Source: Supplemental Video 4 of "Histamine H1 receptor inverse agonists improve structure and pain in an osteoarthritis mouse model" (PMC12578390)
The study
The authors look for drugs that could be repurposed for osteoarthritis. They test cyproheptadine, an antihistamine that binds the histamine H1 receptor, on human joint cells and in a mouse osteoarthritis model, and ask which signalling pathways, including calcium signalling, it acts through.

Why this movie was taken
It is one of six live calcium recordings in cultured TC28 cells, a human chondrocyte (cartilage cell) line. Here the cells receive cyproheptadine (30 μM) alone, with no histamine or other stimulus; the matching control, Supplemental Video 3, shows cells given DMSO, the solvent. Green fluorescence reports intracellular calcium levels (brighter when calcium rises); the indicator is not named in the text available. Single panel, one field of many cells. Playback is stated as 50x speed; the frame interval, total duration and moment of drug addition are not given, and no clock or scale bar is seen in the first and last frames.

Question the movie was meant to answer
Does intracellular calcium change in these cells when cyproheptadine is given alone, and if so, how, when and in which cells?

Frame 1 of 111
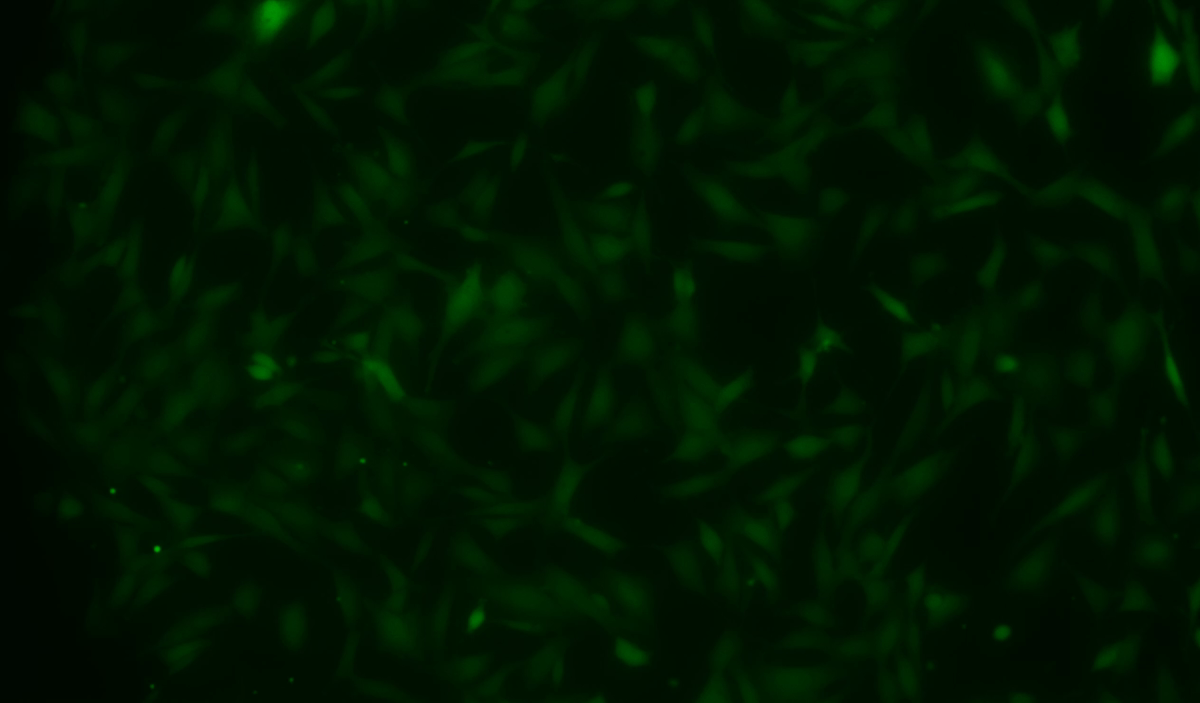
TC28 chondrocytes keep free cytosolic calcium very low, typically near 100 nM, by pumping it out across the plasma membrane and into the endoplasmic reticulum. In chondrocytes generally, the H1 receptor couples through Gq to phospholipase C; the IP3 this makes opens ER stores, and store-operated channels then admit calcium from outside. Cyproheptadine is best known as an inverse agonist at H1 and an antagonist at serotonin receptors. With no histamine added, it should at most quieten any basal H1 signalling, so a rise would point to another target or to a direct effect on membranes or stores, plausible at 30 μM for a cationic amphiphilic drug.

Most cells now look close to rest: the calcium indicator is dim and fairly even through their spindle-shaped or polygonal bodies, in a loose, partly overlapping monolayer. A few cells are much brighter, including some compact or rounded ones. They may hold more calcium, through spontaneous activity or stress, but they could equally be thicker or have taken up more dye; one frame of a single-intensity readout cannot separate these. Whether the drug is already present is unknown, so this frame is a provisional baseline against which each cell can be compared with itself.

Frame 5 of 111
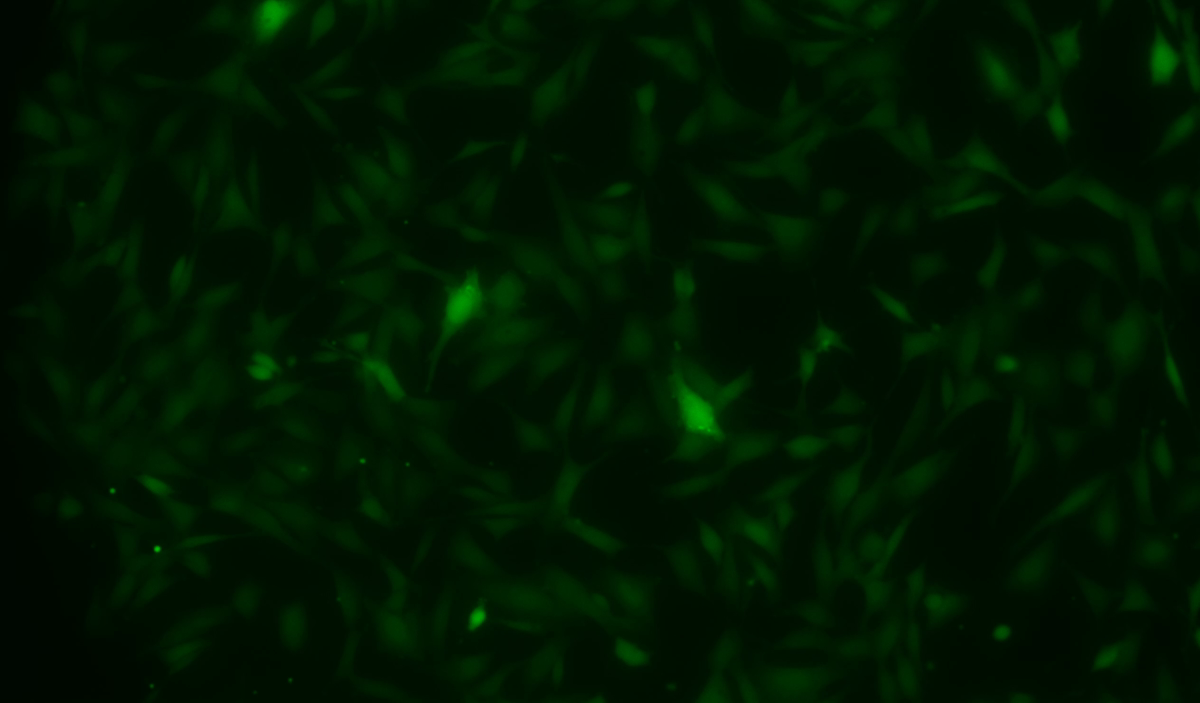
Calcium is rising in a few individual chondrocytes while nearly all the others stay at rest. Two well-separated cells lead. A tailed cell, already somewhat brighter than its neighbours at the start and perhaps already rising, climbs over about two frames. A previously dim polygonal cell brightens steeply at the same time, and both then hold near their new level. A small cell elsewhere begins to brighten only at the end.

Resting cells lie between the two, and the faint glow beside the polygonal cell could be its scattered light, so nothing shows a wave passing through gap junctions or released ATP. Each cell probably crosses its own threshold. A rise that holds, rather than a brief spike, suggests that calcium entry or leak is outpacing the pumps, perhaps store release followed by store-operated entry. Spontaneous signalling, a drug effect and early membrane damage all remain possible, since the moment of addition is unknown. Bright specks at the polygonal cell's edge may be dye-filled organelles or small surface blebs.

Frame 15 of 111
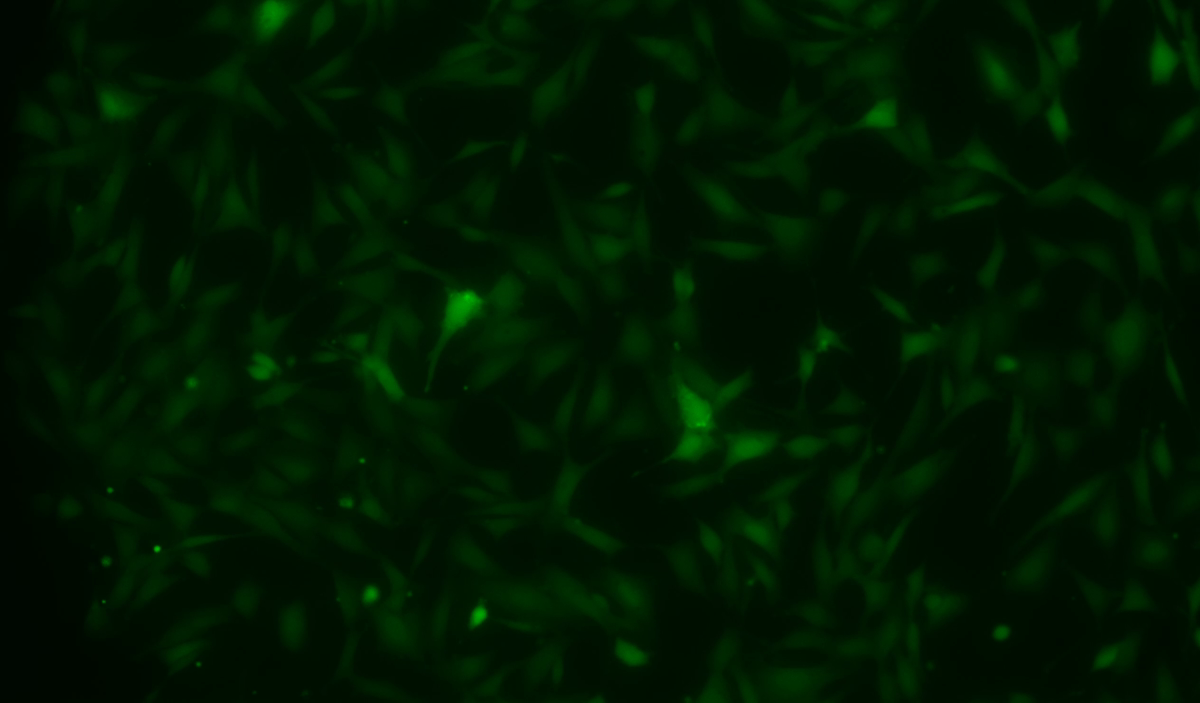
Calcium activity is recruiting more chondrocytes, still a small minority and now partly as a local cluster. The polygonal cell slowly dims from its peak, so its pumps are beginning to outpace entry and release. Meanwhile the spindle-shaped cell below and to its right brightens at frames 9-11, and the cell just below it follows at frames 13-15, its thin process lighting up too. Released ATP or IP3 passing through gap junctions could link these neighbours, although the lag of several frames and the other adjacent cells that stay dim argue against a free-running wave. Two distant cells, near opposite upper corners, also rise, one at frames 9-11 and one at frames 14-15, so independent triggering continues. The tailed cell climbs further until about frame 13.

Around frames 12-13 loose round bodies suddenly appear and are swept along, so the medium has just been disturbed. This probably marks the addition of cyproheptadine: in the histamine recording of the same set, the cells respond from this same frame. If so, most of these responders fired before the drug and are spontaneous. The typical resting cell is still unchanged at frame 15.

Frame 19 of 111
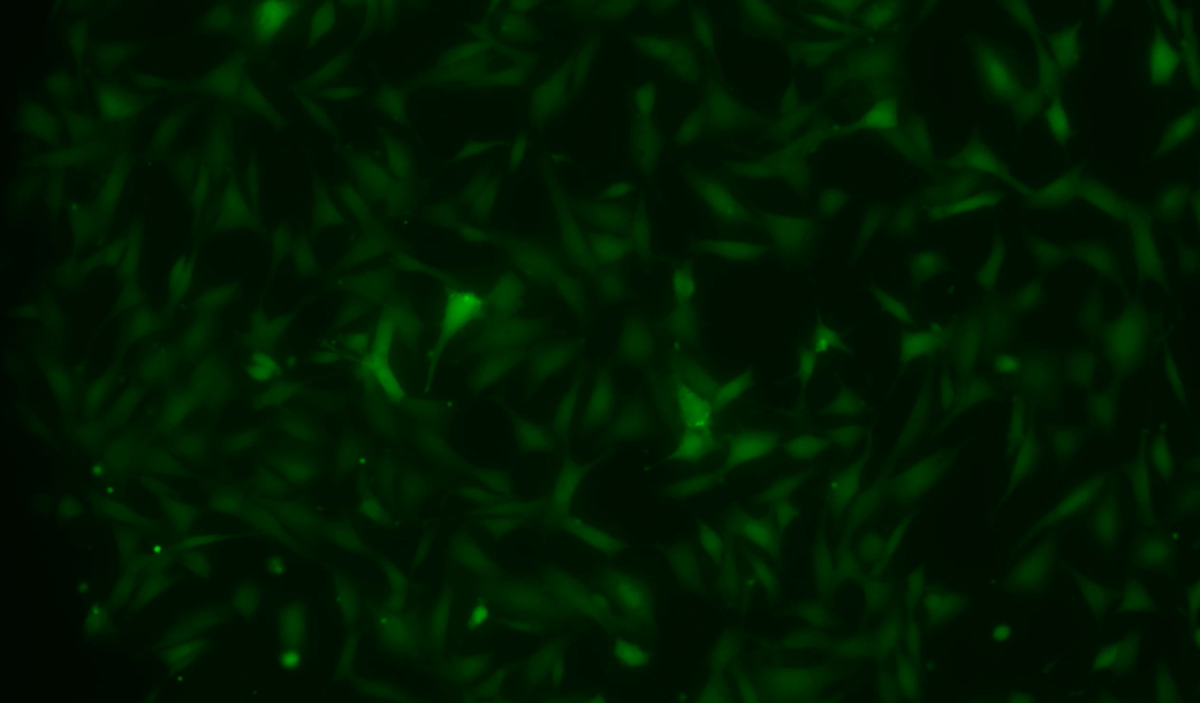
A culture-wide calcium rise is beginning. From about frames 16-17 the chondrocytes that had been at rest brighten together, and by frame 19 the typical cell is about 12% above its level at frame 15, with more than half of the cells up by over 10%. The rise follows the disturbance of the medium by only four or five frames and starts in all parts of the field, as expected if a drug in the medium reaches every cell rather than a wave passing between cells. Flow and solvent are weak explanations, because cells in the DMSO recording dim slightly at this stage. The slow creep also differs from the steep burst that histamine gives through Gq and IP3, so H1 activation is unlikely.

Single-cell events run on top. The upper-left responder loses about a quarter of its signal, and the polygonal cell and the partner below it also dim while their neighbours rise. Near the tailed cell, the upper arm of a Y-shaped pair brightens until frame 19 and the lower arm more slowly. This could be calcium spreading within one branched cell or two overlapping cells; the outlines do not decide.

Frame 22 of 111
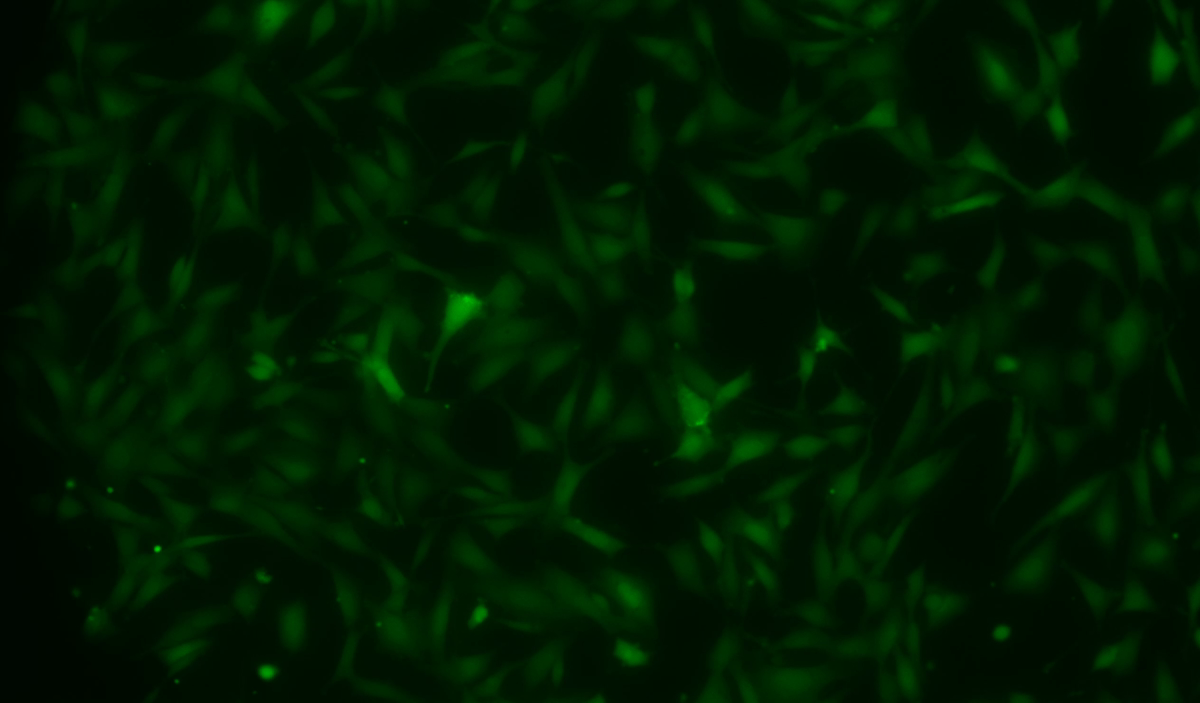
Calcium is rising in nearly the whole culture, and fastest about now. The typical chondrocyte goes from about 12% to about 26% above its level before the rise, and almost nine in ten cells are up by more than 10%. The cells reach their half-way point at about the same time, near frame 22, across the field, so a shared trigger fits better than relay from cell to cell. Cyproheptadine is the likely cause, as DMSO gives no such rise. How it acts is not shown. Cationic amphiphilic antihistamines can release lysosomal calcium through P2RX4 in other cells (PMC9989825), and a leak from the ER or slowed ER pumping would also raise calcium gradually.

Cells that fired earlier behave differently. The upper-right responder, the polygonal cell and the partner below it keep dimming from their own peaks, so export and reuptake still work in them. In the Y-shaped pair the upper arm fades while the lower arm brightens further. Calcium within one continuous cytoplasm should tend to even out, so this favours two overlapping cells. The tailed cell stays high.

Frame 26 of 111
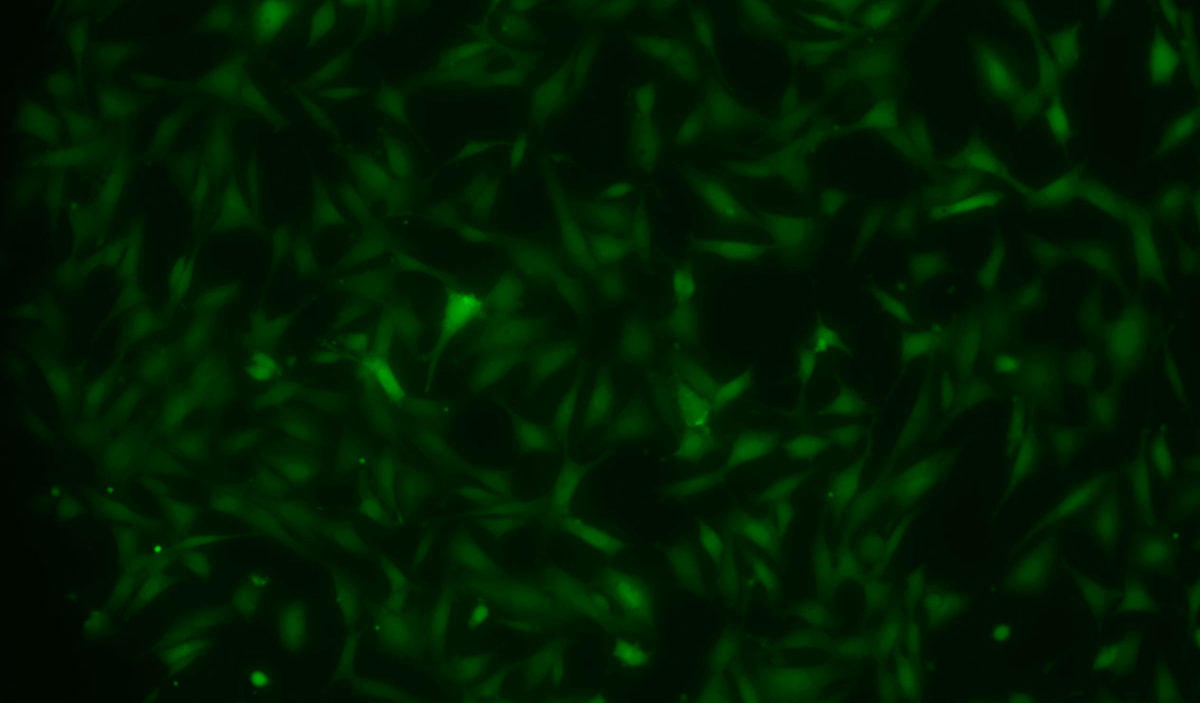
The shared calcium rise is still building, though more slowly. The typical chondrocyte goes from about 26% to about 41% above its level before the rise, and over nine in ten cells are now up by more than 10%. A rise this slow and this general suggests a steady release or leak into the cytosol that the pumps only gradually catch up with, perhaps joined by store-operated entry. It resembles in shape, though not in size, the slow climb in the thapsigargin recording of this set, where ER pumps are blocked. That resemblance does not prove the same mechanism.

The polygonal cell and the partner below it dim further while their neighbours brighten, so their fall is real clearance and not bleaching. The bright specks at the polygonal cell's lower edge stay prominent as its cytosol fades, which favours dye-rich organelles or small blebs over a local cytosolic calcium signal. The tailed cell holds, and the lower arm of the Y-shaped pair climbs with the rest of the culture. Some loose cells still drift slowly.

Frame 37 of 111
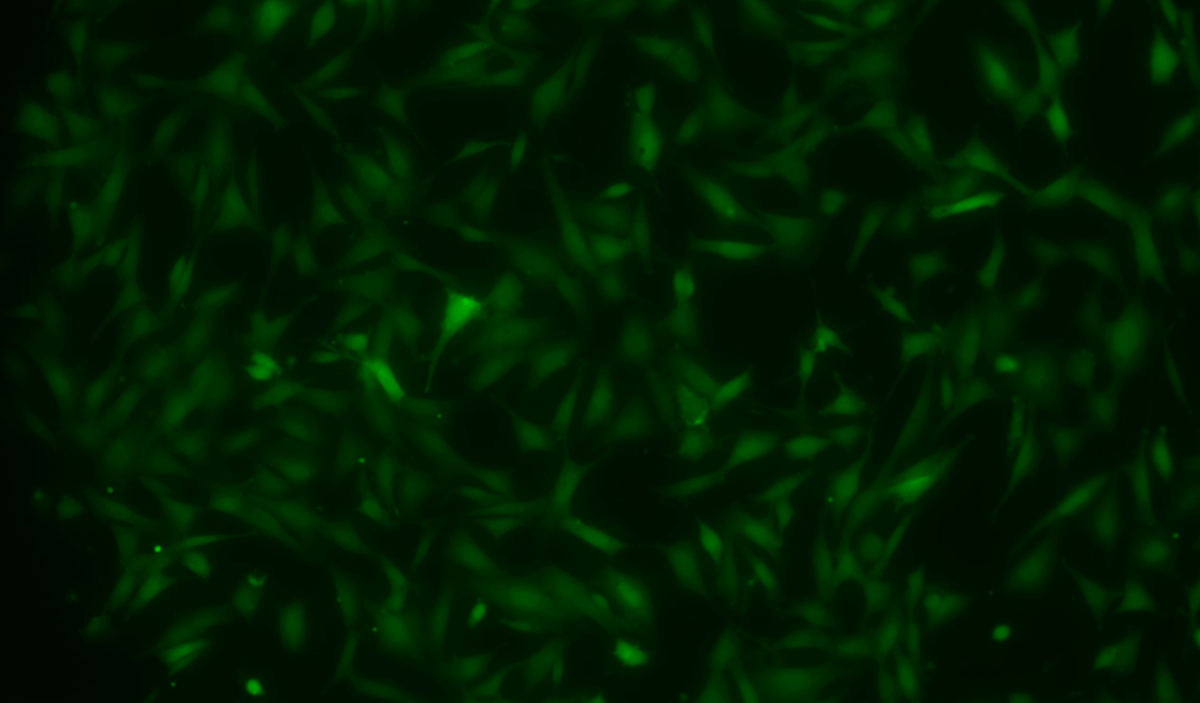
The shared calcium rise reaches its top and flattens. The typical chondrocyte peaks about 46% above its level before the rise at frames 30-34 and has eased only slightly by frame 37, so release or entry is now balanced by export and ER reuptake. Most cells peak between about frames 26 and 40. This spread suggests that each cell's own pumps and stores set its size and timing.

Pulses of single cells ride on this raised level. In the lower right, a spindle-shaped cell rises sharply within about two frames, peaks near frames 30-31, then partly fades. A distant elongated cell at upper centre jumps at frames 34-35, so no single wave links the two. A fast rise with slower decay fits store release followed by pumping. That cell's main dark spot has been visible since the first frame and stands out more when the cytosol is bright, so it is probably a dye-excluding vacuole already present before any drug effect.

The slim cell bordering the central gap rises and levels off with the others. Its irregular outline comes from a loose cell settling against it. The polygonal cell keeps recovering and the tailed cell stays high.

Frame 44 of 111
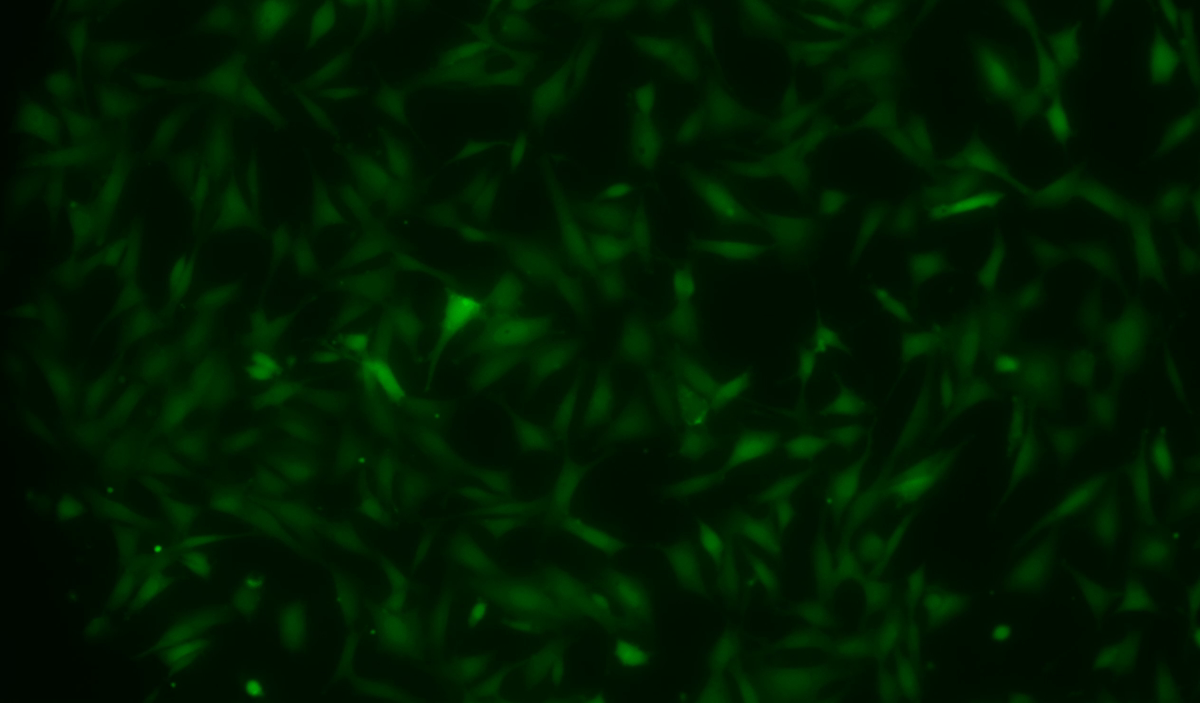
The culture has begun to clear the shared calcium rise. The typical chondrocyte falls from about 43% to about 32% above its level before the rise, so export and ER reuptake now slightly exceed whatever release and entry remain. Resting cells are therefore still clearly above their starting calcium.

Single chondrocytes keep firing at different times during this fall. The spindle-shaped cell below and to the right of the polygonal cell, which first fired near frame 10, fires again at frames 38-41 and has lost about half of that pulse by frame 44. It must have refilled its store in between, and its machinery for releasing calcium works at the raised calcium level. As that pulse ends, a cell just beside the tailed cell rises steeply at frame 43. The tailed cell has stayed bright since early on without promptly recruiting this neighbour, so contact alone is a weak explanation.

The vacuolated upper-centre cell clears most of its pulse, and its dark spot loses contrast as the cytosol dims, as expected of a vacuole shown up by bright dye.

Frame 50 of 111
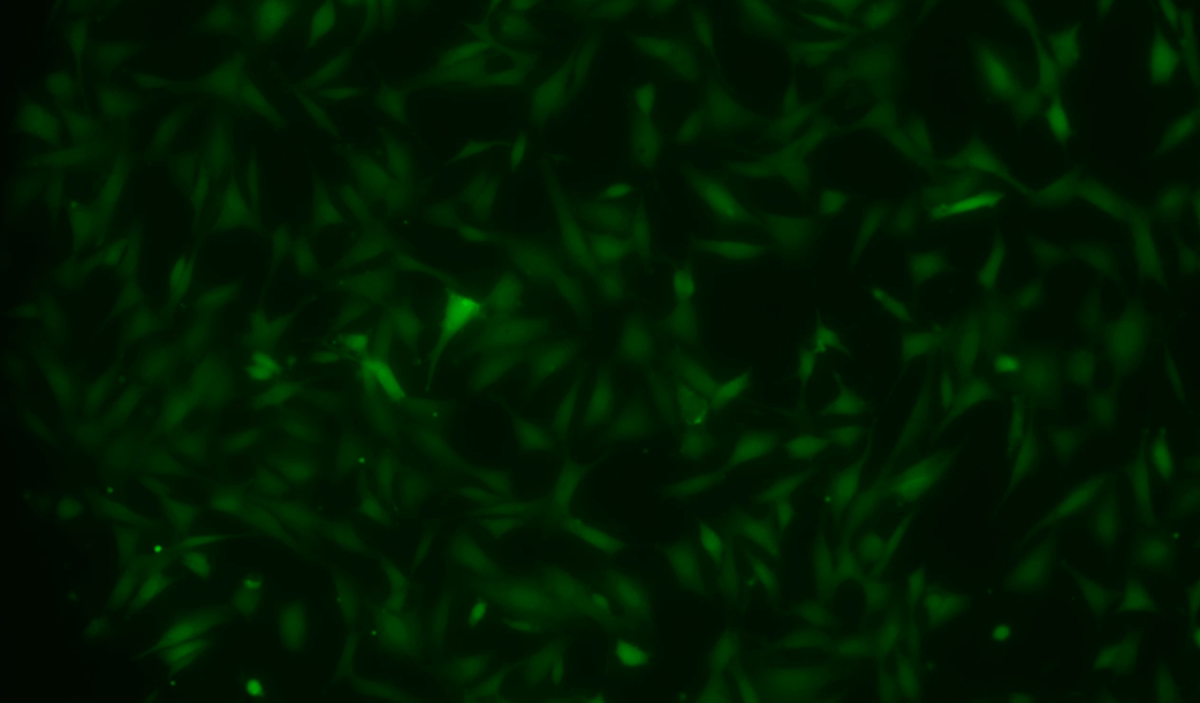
The chondrocytes are in a clearance phase at two scales. Across the culture the shared rise keeps draining, from about 32% to about 22% above its starting level in the typical cell, and the latest single-cell pulses end while no cell clearly starts a new one. The cell beside the tailed cell, which had only just risen, dims steadily from frame 45 and is near its level before the pulse by about frames 48-50. Its extra calcium therefore lasted only a few frames, which fits a small ER release without lasting entry. The spindle-shaped cell below and to the right of the polygonal cell also loses the remainder of its second pulse, and the lower-right responder fades further.

The tailed cell stays bright, with only slight dimming, while its neighbour recovers, so the two cells do not share a calcium level. If gap junctions connect them, they are not equalising calcium. The tailed cell's plateau probably reflects its own entry, poor clearance or dye load.

The decline in so many cells shows that pumping and reuptake still work, which argues against general membrane damage by cyproheptadine.

